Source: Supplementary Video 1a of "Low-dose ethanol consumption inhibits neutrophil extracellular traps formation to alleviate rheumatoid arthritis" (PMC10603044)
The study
The authors treat mice with collagen-induced arthritis with low-dose ethanol or acetate. In culture, they test how acetate affects neutrophil-like cells and their neutrophil extracellular traps (NETs, DNA released from the cell).

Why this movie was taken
It is the PMA-only movie of a pair; the other (1b) has acetate plus PMA. The cells are dHL-60: human HL-60 cells made neutrophil-like with 1.3% DMSO for 7 days. PMA (20 nM in the methods) is the stimulus used to induce NETs. Green is Sytox-green, a DNA dye that does not enter cells with intact membranes; the paper uses it to show DNA outside the nucleus. Grey is transmitted light. Single panel, 40x objective, 37 °C and 5% CO2, one frame every 3 min for 4 h; printed clock 12:39:22 to 16:39:22. No scale bar is visible. The exact moment of PMA addition relative to the first frame is not stated.

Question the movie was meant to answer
Does Sytox-green staining change in PMA-treated cells over 4 h, and if so when, where and in what form?

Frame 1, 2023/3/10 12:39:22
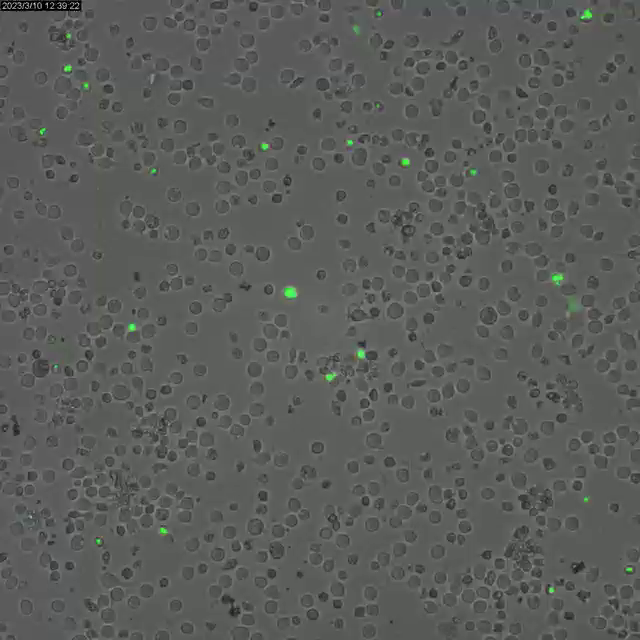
The dHL-60 cells here are a neutrophil-like population, and nearly all of them still have a plasma membrane that keeps Sytox-green away from their DNA. In neutrophils, PMA is known to activate protein kinase C directly, bypassing surface receptors. This drives NADPH oxidase to make reactive oxygen. Granule proteases and histone modification then help loosen the chromatin, until the nuclear envelope and plasma membrane fail and DNA spills out as a NET, typically over hours. Sytox reports only that last stage, when dye and DNA meet, so it cannot by itself separate NET release from other lytic death.

Of several hundred cells, only about twenty sites are stained. Most are compact spots no larger than a cell, which fits condensed nuclei in cells that were already permeable, probably lost during differentiation or handling. A couple are hazier and could be loosened DNA or out-of-focus dead cells. Among the rounded, unstained cells are small, dark, shrunken ones and granular clumps; some are probably apoptotic cells or debris, as DMSO-differentiated cultures are mixed and prone to apoptosis.

Because the time of PMA addition is unknown, this is a starting level rather than a true unstimulated baseline. The test is whether intact cells now become stained, and whether their DNA stays compact or spreads.

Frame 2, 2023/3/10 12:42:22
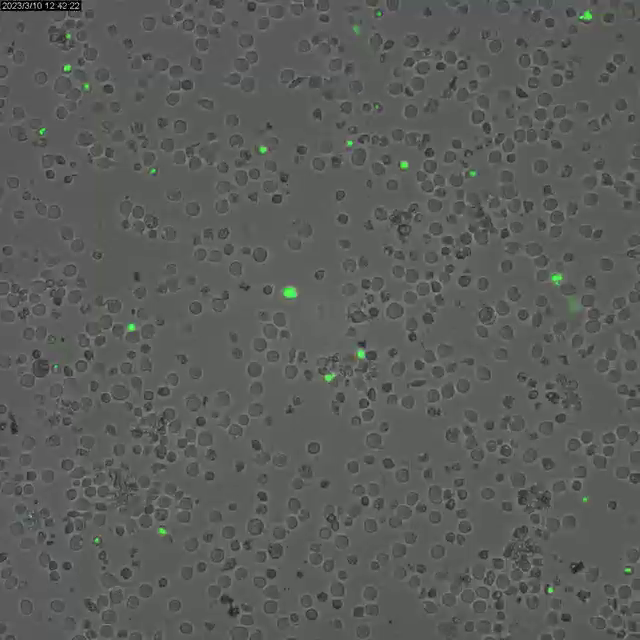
The plasma membranes of the intact cells keep holding over these three minutes: the same twenty or so sites are Sytox-positive, and no previously unstained cell has clearly taken up dye. The DNA already exposed also stays in place. The compact spots remain compact, and the few hazy patches neither spread nor fade noticeably, which fits cells that were permeable before the movie began better than NETs actively unfolding.

Some cells, stained and unstained alike, shift by a fraction of a cell width. Because dead cells move too, this is more likely settling or drift of loosely attached cells than crawling, and the rounded cells show no obvious flattening or spreading.

This silence does not mean PMA is inactive. In neutrophils, kinase activation and the oxidative burst begin within minutes, but Sytox cannot see them; it responds only once the membrane fails. The stained count so far therefore serves as a steady starting level.

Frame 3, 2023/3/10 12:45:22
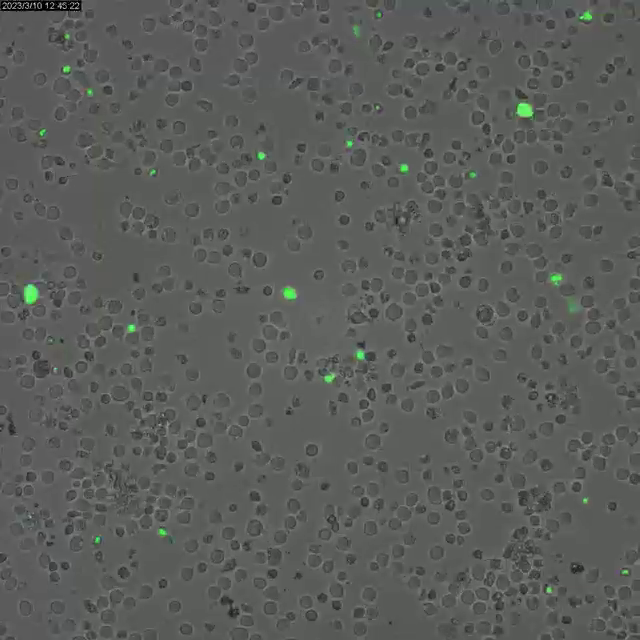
Two dead, already permeable cells have probably settled into view: bright Sytox signals appear near the left edge and toward the upper right, where nothing was stained three minutes ago. Cells losing their membrane barrier within one frame interval would give the same signal, but the transmitted-light image argues against that. The upper-right spot held only a few specks, no cell, and the cells around it are all still there and unstained. The left-edge signal lies mostly over a gap between cells, although it partly covers one small cell, so rupture in place is less firmly excluded there.

Both signals are about as wide as a cell or slightly larger, unlike most older, compact spots. Chromatin that swelled before the membrane broke would look like this, but that would have happened out of view, and glare from such bright staining inflates the size. No strands or cloud extend outward. Six minutes of recording would in any case be early for NETs if PMA was added just before filming.

The older stained sites and the other cells are essentially unchanged, so I see no clear membrane failure among the settled cells yet.

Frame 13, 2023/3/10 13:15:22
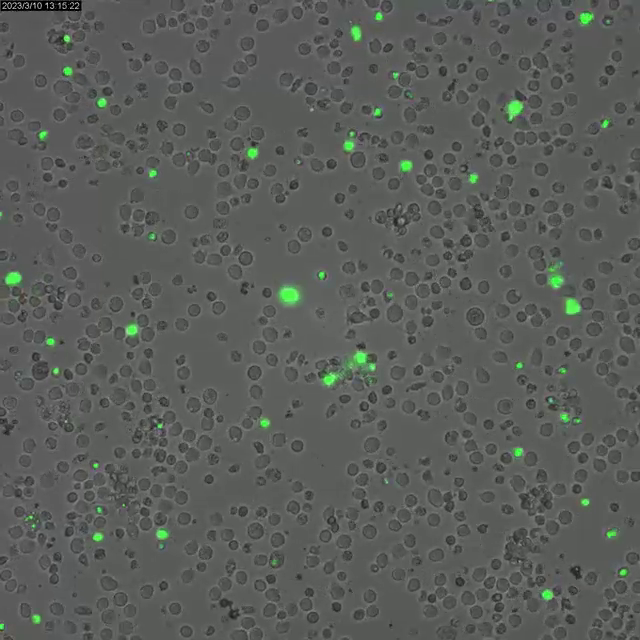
More cells are losing their membrane barrier, one at a time: Sytox-positive sites have roughly doubled in 30 minutes, yet the great majority of cells still exclude the dye. Most new sites are small, compact spots, some on shrunken cells or within granular clumps, which suggests late apoptotic cells turning leaky more than NETs.

The best candidate for extracellular DNA is the central clump. Between 13:00 and 13:06, a diffuse, speckled signal appeared between its two stained cells, then strengthened. DNA is probably spreading among the cells there, by NET release or by lysis, though newly permeable debris could contribute. The bright upper-right cell has also had a short tail since about 12:51, so its DNA may not be fully contained.

Many older sites are brighter and broader, including the hazy one at right. Chromatin loosening could do this, but so could continued dye binding or sharper focus.

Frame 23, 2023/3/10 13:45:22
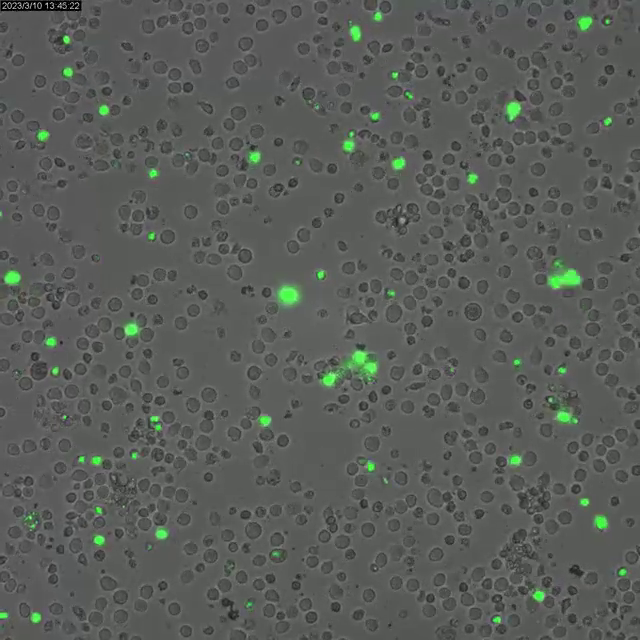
The cells keep failing singly, with no wave of NET release 66 minutes into the recording. Sytox-positive sites rise modestly, mostly as compact or speckled signals on shrunken cells and clumps, including one at lower centre by 13:39. Most cells still exclude the dye.

The central clump gains most. Its third stained cell grew from a small spot to a bright, nearly cell-sized signal by about 13:36, and the haze among the cells persists. This fits DNA accumulating locally, though newly permeable cells and their glare account for part of it.

The large patch at right is not one NET unfolding: a bright body, already shifting and changing shape, met its hazy neighbour between 13:39 and 13:45. Sticky DNA or a tugging live cell might explain this, as might passive drift. A lower-right site also moved while becoming brighter and rounder, consistent with chromatin swelling or continued dye binding. The tail on the upper-right cell has not lengthened, so it gives no sign of continuing release.

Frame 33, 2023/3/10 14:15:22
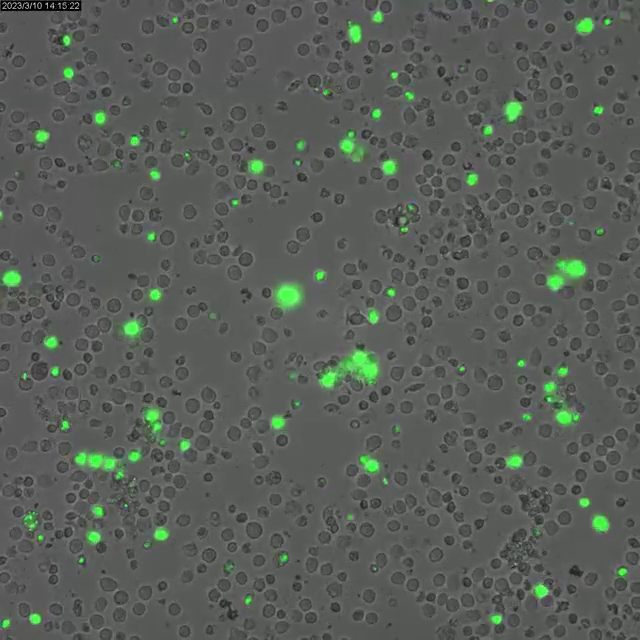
The dHL-60 cells are losing membrane integrity faster than in the previous half hour, though still one by one: stained sites rise from about 65 to about 100, yet most cells exclude the dye. Two courses can be followed in single cells. Left of centre, a dark, shrunken cell was unstained at 13:54, had a small bright core by 14:00 and a cell-sized signal by 14:06, which fits a condensed nucleus binding dye as the membrane leaks. Above the centre, beside a compact site, a granular cell paled into a thin-walled, two-lobed ghost by about 14:00, and a diffuse, cell-sized Sytox signal filled both lobes by 14:12 to 14:15. Losing internal structure before dye enters would fit chromatin loosening ahead of rupture, as in NETosis, though other lytic death can also leave a pale ghost.

Death also appears clustered. At lower left, a third stained body joined two positive neighbours by 14:06, making a row, and nearby granular clumps gained speckles. Shared debris, local toxicity or collection of dying cells could explain this.

The central clump's haze is now stronger and more continuous, supporting DNA outside intact nuclei, although glare contributes. The paired bodies at right have partly separated again, so their contact was not a lasting merger. No long NET strands are evident.

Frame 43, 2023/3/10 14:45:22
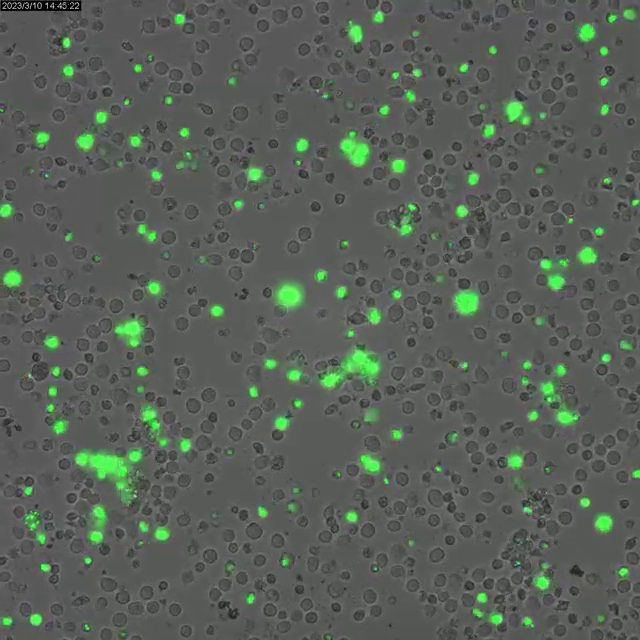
The dHL-60 population is losing membrane integrity faster again: stained sites rise from about 100 to about 170, mostly small and compact, though most cells still exclude the dye.

Two large granular cells, unstained until now, can be followed through rupture. At upper left, one became coarsely granular, showed dye in part of its body at 14:18 and was bright by about 14:24. Right of centre, another first showed patches at 14:27. At 14:30 the dye lay in two off-centre bodies, perhaps nuclear lobes, with the rest of the cell dark. It filled most of the cell by 14:36, and by 14:45 the signal was roughly one and a half times the cell's earlier width. Dye reaching a lobed nucleus whose chromatin then swells and spills would explain this, making it the strongest NETosis candidate so far, although glare and lytic swelling remain possible. With the ghost-like cell above the centre, three large cells have failed within about 15 minutes. That is roughly 90 to 110 minutes into the recording, near the 90 minutes reported for PMA-induced NETs in primary neutrophils [PMC5529471], if PMA was added just before filming.

The lower-left row has spread into the adjoining granular clump, probably through both released DNA and newly permeable debris. At right, the paired bodies separated further, leaving small stained pieces between them, possibly sticky DNA or fragments. Released DNA, if present, stays local rather than forming long strands.

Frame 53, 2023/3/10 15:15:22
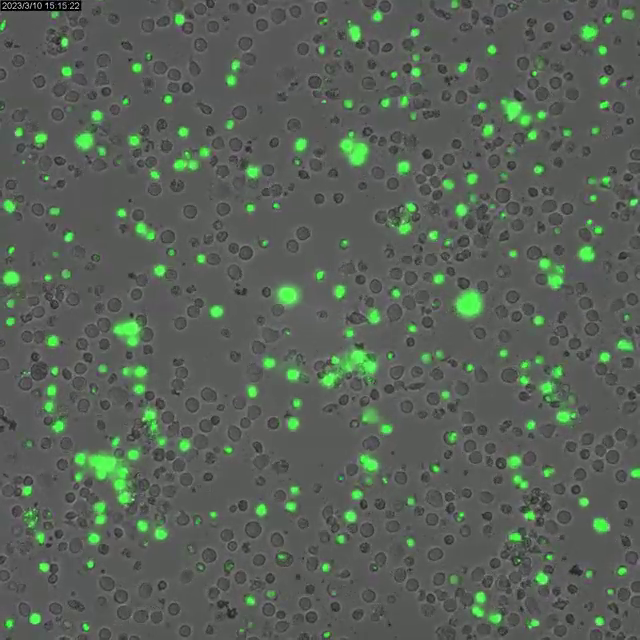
The dHL-60 cells are still losing membrane integrity asynchronously 2.6 hours into the recording, about as fast as in the last half hour, with stained sites rising from about 170 to about 240. This interval adds mostly small, compact Sytox-positive bodies rather than spreading DNA. In a group of dim bodies at upper left, dye builds up from about 14:45 and gives several bright, discrete spots by 14:57. Two faint bodies left of centre also sharpen into small bright ones by 15:00. These profiles fit condensed, probably late apoptotic nuclei becoming leaky. Most rounded cells still exclude the dye.

The strongest NETosis candidate, right of centre, reached roughly two neighbouring cell widths by about 15:00 and has not widened since; its outline is rounder and smoother. Its DNA has probably decondensed into a swollen, locally held mass, though glare exaggerates its size.

The central clump's haze does not spread outward. It looks patchier from 15:06, but Sytox signal dims across the whole field at the same time, so this does not show DNA collapsing or dispersing. A new body on the clump's upper-left side takes up dye from about 15:06. At lower left, the signal within the granular clump now resolves into separate compact bodies, which favours newly permeable cells over the released DNA I suggested earlier.

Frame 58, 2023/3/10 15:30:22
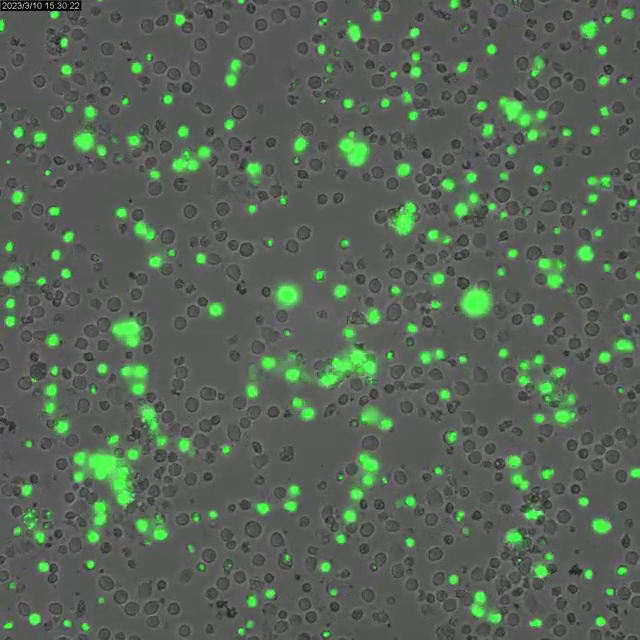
The granular clump above and right of centre is now exposing much of its DNA to Sytox. A few stained bodies and speckles became a nearly continuous, ragged signal between 15:15 and about 15:24, then held. This course over several frames fits sequential membrane failure with chromatin loosening and spilling among packed bodies, though several leaky, dying cells whose glare merges could look the same. It adds to the hint that granular cells and clumps are close to rupture.

The strongest NETosis candidate, right of centre, shifts sideways by about half a cell width and stays round, but it is no wider than at about 15:00. Its DNA is probably fully loosened yet still held together as one mass, which can move as a unit.

At the central clump, the body on its upper-left side brightens and the haze looks continuous again, although Sytox signal has also recovered across the field, so new release need not be involved. A faint haze beside stained cells left of the clump may be released DNA or glare.

Elsewhere, compact new sites accumulate singly, bringing the total to about 270, while most rounded cells still exclude the dye.

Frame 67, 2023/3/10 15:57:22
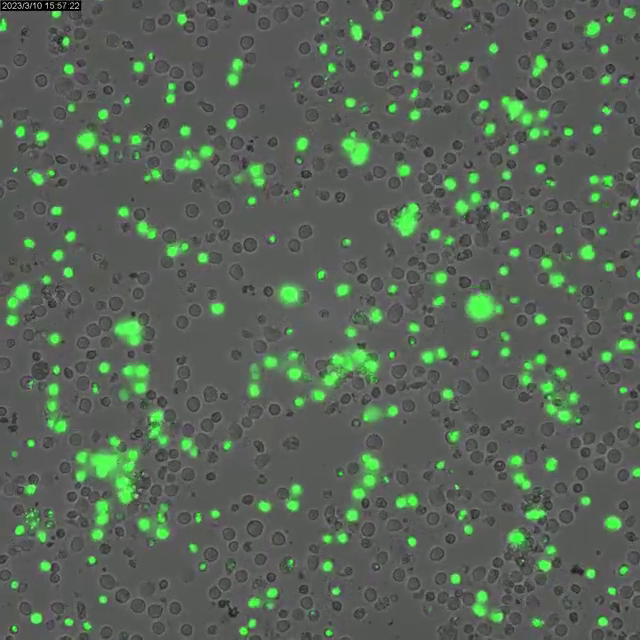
The dHL-60 cells continue to lose membrane integrity one by one, but more slowly: only about twenty stained sites are added in 27 minutes, mostly small, compact bodies, and any loosened DNA stays local. Below the central clump, a faint body beside a bright one becomes equally bright between 15:33 and 15:39. Below the strongest NETosis candidate, another builds up over about 12 minutes from 15:42. These different speeds suggest abrupt rupture in some cells and slower leakage in others.

The strongest candidate keeps its width, so its DNA probably remains decondensed but held together. Its neighbours are now failing. A pale, shrunken cell about one cell width away, unstained at 15:45, takes up dye at 15:48, and the candidate's mass lies against it by 15:57; a second shrunken neighbour stains over the same minutes. The small body at the candidate's edge is therefore a separate dying cell, not a fragment. Toxic contents from the ruptured cell could have hurt them, but they were already shrunken, so chance is as likely.

The hazy body below the central clump persists without spreading, consistent with retained, loosened chromatin or a defocused dead cell. A stained cell nearby gradually pivots around its partner toward the clump, and bodies at left are displaced too; passive drift, tugging live cells or sticky DNA could do this. Many rounded cells still exclude dye.

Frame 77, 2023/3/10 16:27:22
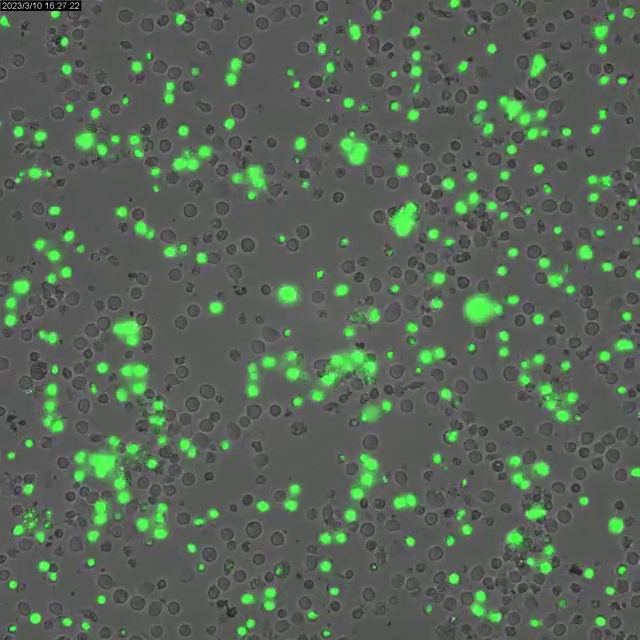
The dHL-60 cells lose membrane integrity more slowly still: this half hour adds about two dozen mostly small Sytox-positive sites, against about seventy in each of the busiest half hours, and many rounded cells still exclude the dye. The cells most prone to rupture may already have failed, leaving a less responsive or less differentiated fraction.

Rearrangement of dead material dominates instead. In the lower-left granular clump, stained bodies that formed one mass pull apart between about 16:09 and 16:12, while the granular material shifts. Such an abrupt change fits passive displacement or a tugging live cell better than DNA breakdown, and shows that part of the mass was separate bodies.

The strongest NETosis candidate moves back and forth, and from about 16:06 it tapers into the dead neighbour at its edge, staying joined to it. Sticky, loosened DNA could bridge them, though overlapping glare could too. Above and left of centre, a group of separate stained bodies brightens and draws together from about 16:15, and its stained area grows by roughly half over the interval. Continued dye binding, further local DNA exposure or merging glare could each do this. Still, no long NET strands spread from any site.

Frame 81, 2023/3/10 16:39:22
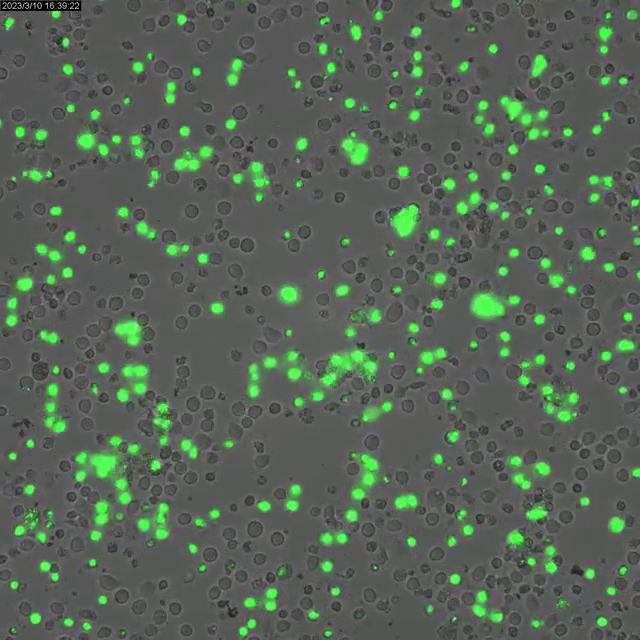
The dHL-60 population ends the recording near a plateau: almost no new cells lose membrane integrity in these 12 minutes, and many rounded cells still exclude Sytox.

Dead material keeps rearranging. The strongest NETosis candidate closes up with the dead neighbour at its edge by about 16:33, becoming one broader oval. Sticky, loosened DNA could hold them together, though drift and overlapping glare could too. The group above and left of centre thins from about 16:33, losing about a sixth of its stained area, and its separate bodies show again. That favours crowding and glare over lasting DNA release there, although dispersal or digestion of loosened DNA is also possible.

Over four hours, then, Sytox staining rises asynchronously from about twenty-five sites to roughly three hundred, mostly compact dead cells, with a few swollen or hazy masses that may be local NETs and no long strands. Without an unstimulated control, this movie cannot say how much of that death PMA caused.

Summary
PMA is known to activate protein kinase C and, through NADPH oxidase, to drive neutrophils toward chromatin decondensation and membrane rupture. Sytox sees only the end, when dye reaches DNA. At 12:39 nearly all dHL-60 cells excluded it, with about twenty-five sites already stained. Two bright additions at 12:45 were probably dead cells settling into view. Cells then failed singly: sites reached about 50 by 13:15, 100 by 14:15, 170 by 14:45 and 240 by 15:15. New failures were most frequent from about 14:30 to 15:20 and slowed from about 15:30. The count neared a plateau after about 16:00, at roughly 300. Many rounded cells still excluded dye at 16:39.

Most stained DNA stayed compact, fitting condensed, probably late apoptotic nuclei becoming leaky. A few cells behaved differently. Three large granular or ghost-like cells took up dye between about 14:12 and 14:27. The one right of centre first stained at 14:27, filled most of the cell by 14:36 and spanned about two neighbouring cell widths by about 15:00, then stopped widening: probably decondensed chromatin held together. Granular clumps also gained ragged, hazy staining, notably the one above and right of centre between 15:15 and 15:24. Dead bodies also shifted, joined and separated.

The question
Yes, Sytox staining increases in these PMA-treated cells. The rise is clear by 13:15, much larger by 14:45 and 15:30, and little further advanced between 16:00 and 16:39. It appears across the field at scattered single cells and locally in granular clumps. Its form is mostly compact, cell-sized or smaller bodies, with a few swollen masses and hazy patches but no long strands.

The movie answers when and where clearly, but form only partly: glare and overlap blur the boundary between nuclear and extracellular DNA, so NETs are possible, not proven. In the paired acetate-plus-PMA movie, sites rise only from about 10 to about 60, mostly in the last hour and a half. If both were imaged alike, illumination alone does not explain the rise here. That is one field each, however, and the PMA field began with more dead cells and clumps. Without an untreated control or a known PMA time, the movie cannot attribute the rise to PMA.

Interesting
First, two death forms seem to coexist: many compact bodies and few swollen masses. In primary neutrophils PMA-induced NETs appear after about 90 minutes [PMC5529471], close to when the three large cells failed if PMA was added just before filming. DMSO-differentiated HL-60 cells are reported to form NETs less efficiently than primary neutrophils and to have low viability [PMC12416653], which fits the mixture. I am fairly sure of the shapes, unsure of the cause. Caspase-3 reporters, citrullinated histone H3 and elastase staining, plus CD11b and NADPH oxidase inhibition, would test this.

Second, many cells still exclude dye as staining levels off. They may be resistant, undifferentiated or simply slower. The plateau is moderately certain, though crowding hampers counting. Longer imaging, a second PMA dose and an oxidative-burst probe with CD11b would distinguish these.

Third, stained bodies collect in granular clumps and rows, and shrunken neighbours of the largest swollen mass take up dye from about 15:42 to 15:51. Injured cells could damage neighbours, sticky DNA could gather debris, or dying cells could simply clump beforehand. Clustering is visible, but spreading death is only a guess. Tracking with randomised death times would test contagion; DNase, added to live cultures, would test whether DNA holds bodies together.

